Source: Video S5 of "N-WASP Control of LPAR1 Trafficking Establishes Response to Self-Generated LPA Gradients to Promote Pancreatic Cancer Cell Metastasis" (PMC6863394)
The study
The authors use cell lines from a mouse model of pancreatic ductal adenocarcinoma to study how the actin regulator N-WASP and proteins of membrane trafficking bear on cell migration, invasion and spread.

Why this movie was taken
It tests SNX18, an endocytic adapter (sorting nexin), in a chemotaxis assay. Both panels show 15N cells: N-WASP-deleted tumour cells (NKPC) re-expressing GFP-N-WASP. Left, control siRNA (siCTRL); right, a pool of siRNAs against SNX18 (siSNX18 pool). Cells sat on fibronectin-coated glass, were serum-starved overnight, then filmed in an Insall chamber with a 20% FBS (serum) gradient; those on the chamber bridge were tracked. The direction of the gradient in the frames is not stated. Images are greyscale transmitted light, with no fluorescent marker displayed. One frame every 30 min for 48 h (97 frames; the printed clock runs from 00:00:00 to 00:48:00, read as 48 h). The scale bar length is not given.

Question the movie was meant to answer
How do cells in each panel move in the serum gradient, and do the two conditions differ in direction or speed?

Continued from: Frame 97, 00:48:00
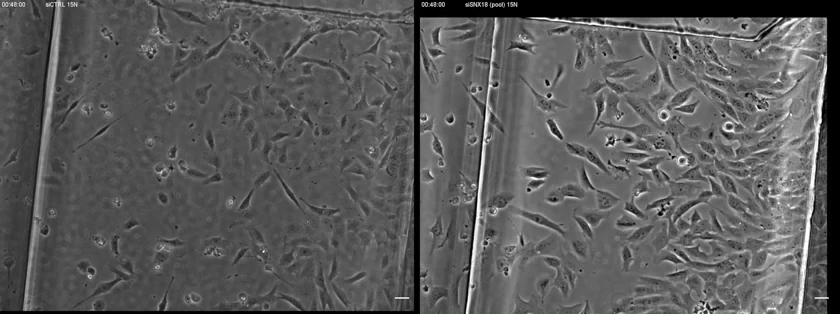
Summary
These tumour cells crawl by protruding, gripping fibronectin through integrins and retracting the rear. N-WASP, acting through Arp2/3, can supply branched actin; SNX18 may link it to receptor trafficking. Neither molecule is visible here.

At 00:00 both populations are sparse, with mixed axes. Cells in both then crawl, turn and divide throughout. During roughly the first day both drift toward the same side of the bridge, most clearly from 04:00 to 16:00, and the drift then fades. In the depleted panel this is the side of the original cluster; at the opposite edge some cells probably enter around 10:00. By 22:00 many depleted cells touch end to end in mid-bridge, but these contacts break up by 24:00. Near the crowded edge, spindle-shaped cells lie side by side from about 30:00; their common axis turns from oblique at 32:00 to nearly perpendicular to the edge at 48:00. Controls become denser toward the corresponding side, but less tightly packed.

Division repeatedly interrupts migration: cells round up, become compact pairs and usually re-elongate within half an hour to an hour. Rear release is often slower, leaving tails or beaded strands for hours.

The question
The movie answers this partly. Both populations migrate with a biased, wandering path. From 04:00 to 10:00, 73% of 74 followed controls and 70% of 44 depleted cells end nearer the side that later crowds, with a net drift just under 1% of the bridge width per hour and the same path speed, about 3%. From 10:00 to 16:00 the bias is weaker in controls (58%) and stronger in depleted cells (78%). Controls show no net drift after 24:00 and depleted cells none after about 36:00. This timing fits a cue that decays, as gradients in this chamber type are reported stable for about 24 hours (PMC3001854). Depleted cells are not slower; after 24:00 controls are, as some stop moving. Loss of SNX18 therefore shows no obvious defect in direction or speed here. The gradient direction is unstated, starting distributions differ, control bubbles persist until nearly 16:00, and these are short tracks from one chamber each, so a modest effect needs replicate tracks.

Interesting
1. The crowded depleted cells keep a common axis that turns by about 45 degrees while net drift is fading (32:00–48:00). Contact-driven ordering, or a gradient sharpened by cells consuming attractant, may set it; melanoma cells make such gradients by breaking down LPA (PMC4196730). The alignment is clear, its strength fluctuates and its cause is uncertain. Compare equal densities with and without a gradient, tracking polarity with a Golgi marker.

2. Mitotic cells leave beaded strands on fibronectin (11:00–11:30, 38:00–39:30, 40:00–40:30), and one daughter re-elongates along an old process by 03:30. Retraction fibres could preserve a migration axis through division, although in other cells oncogenic Ras severs these fibres and erodes shape memory (PMC7614879). I am fairly confident in the strands, less so in this memory. Image membrane and integrin, then cut fibres by laser or use micropatterns to test daughter headings.

3. Refractile controls appear in the sparser half of their bridge from about 38:00 and stay unmoved to 48:00, more joining by 45:00, while many depleted cells stay spread, though some of those also contract or fail. This could reflect poorer survival or attachment away from the crowded edge. The bodies are evident; a link to SNX18 is doubtful with one chamber each. Add caspase and viability dyes, matching seeding density across replicates.

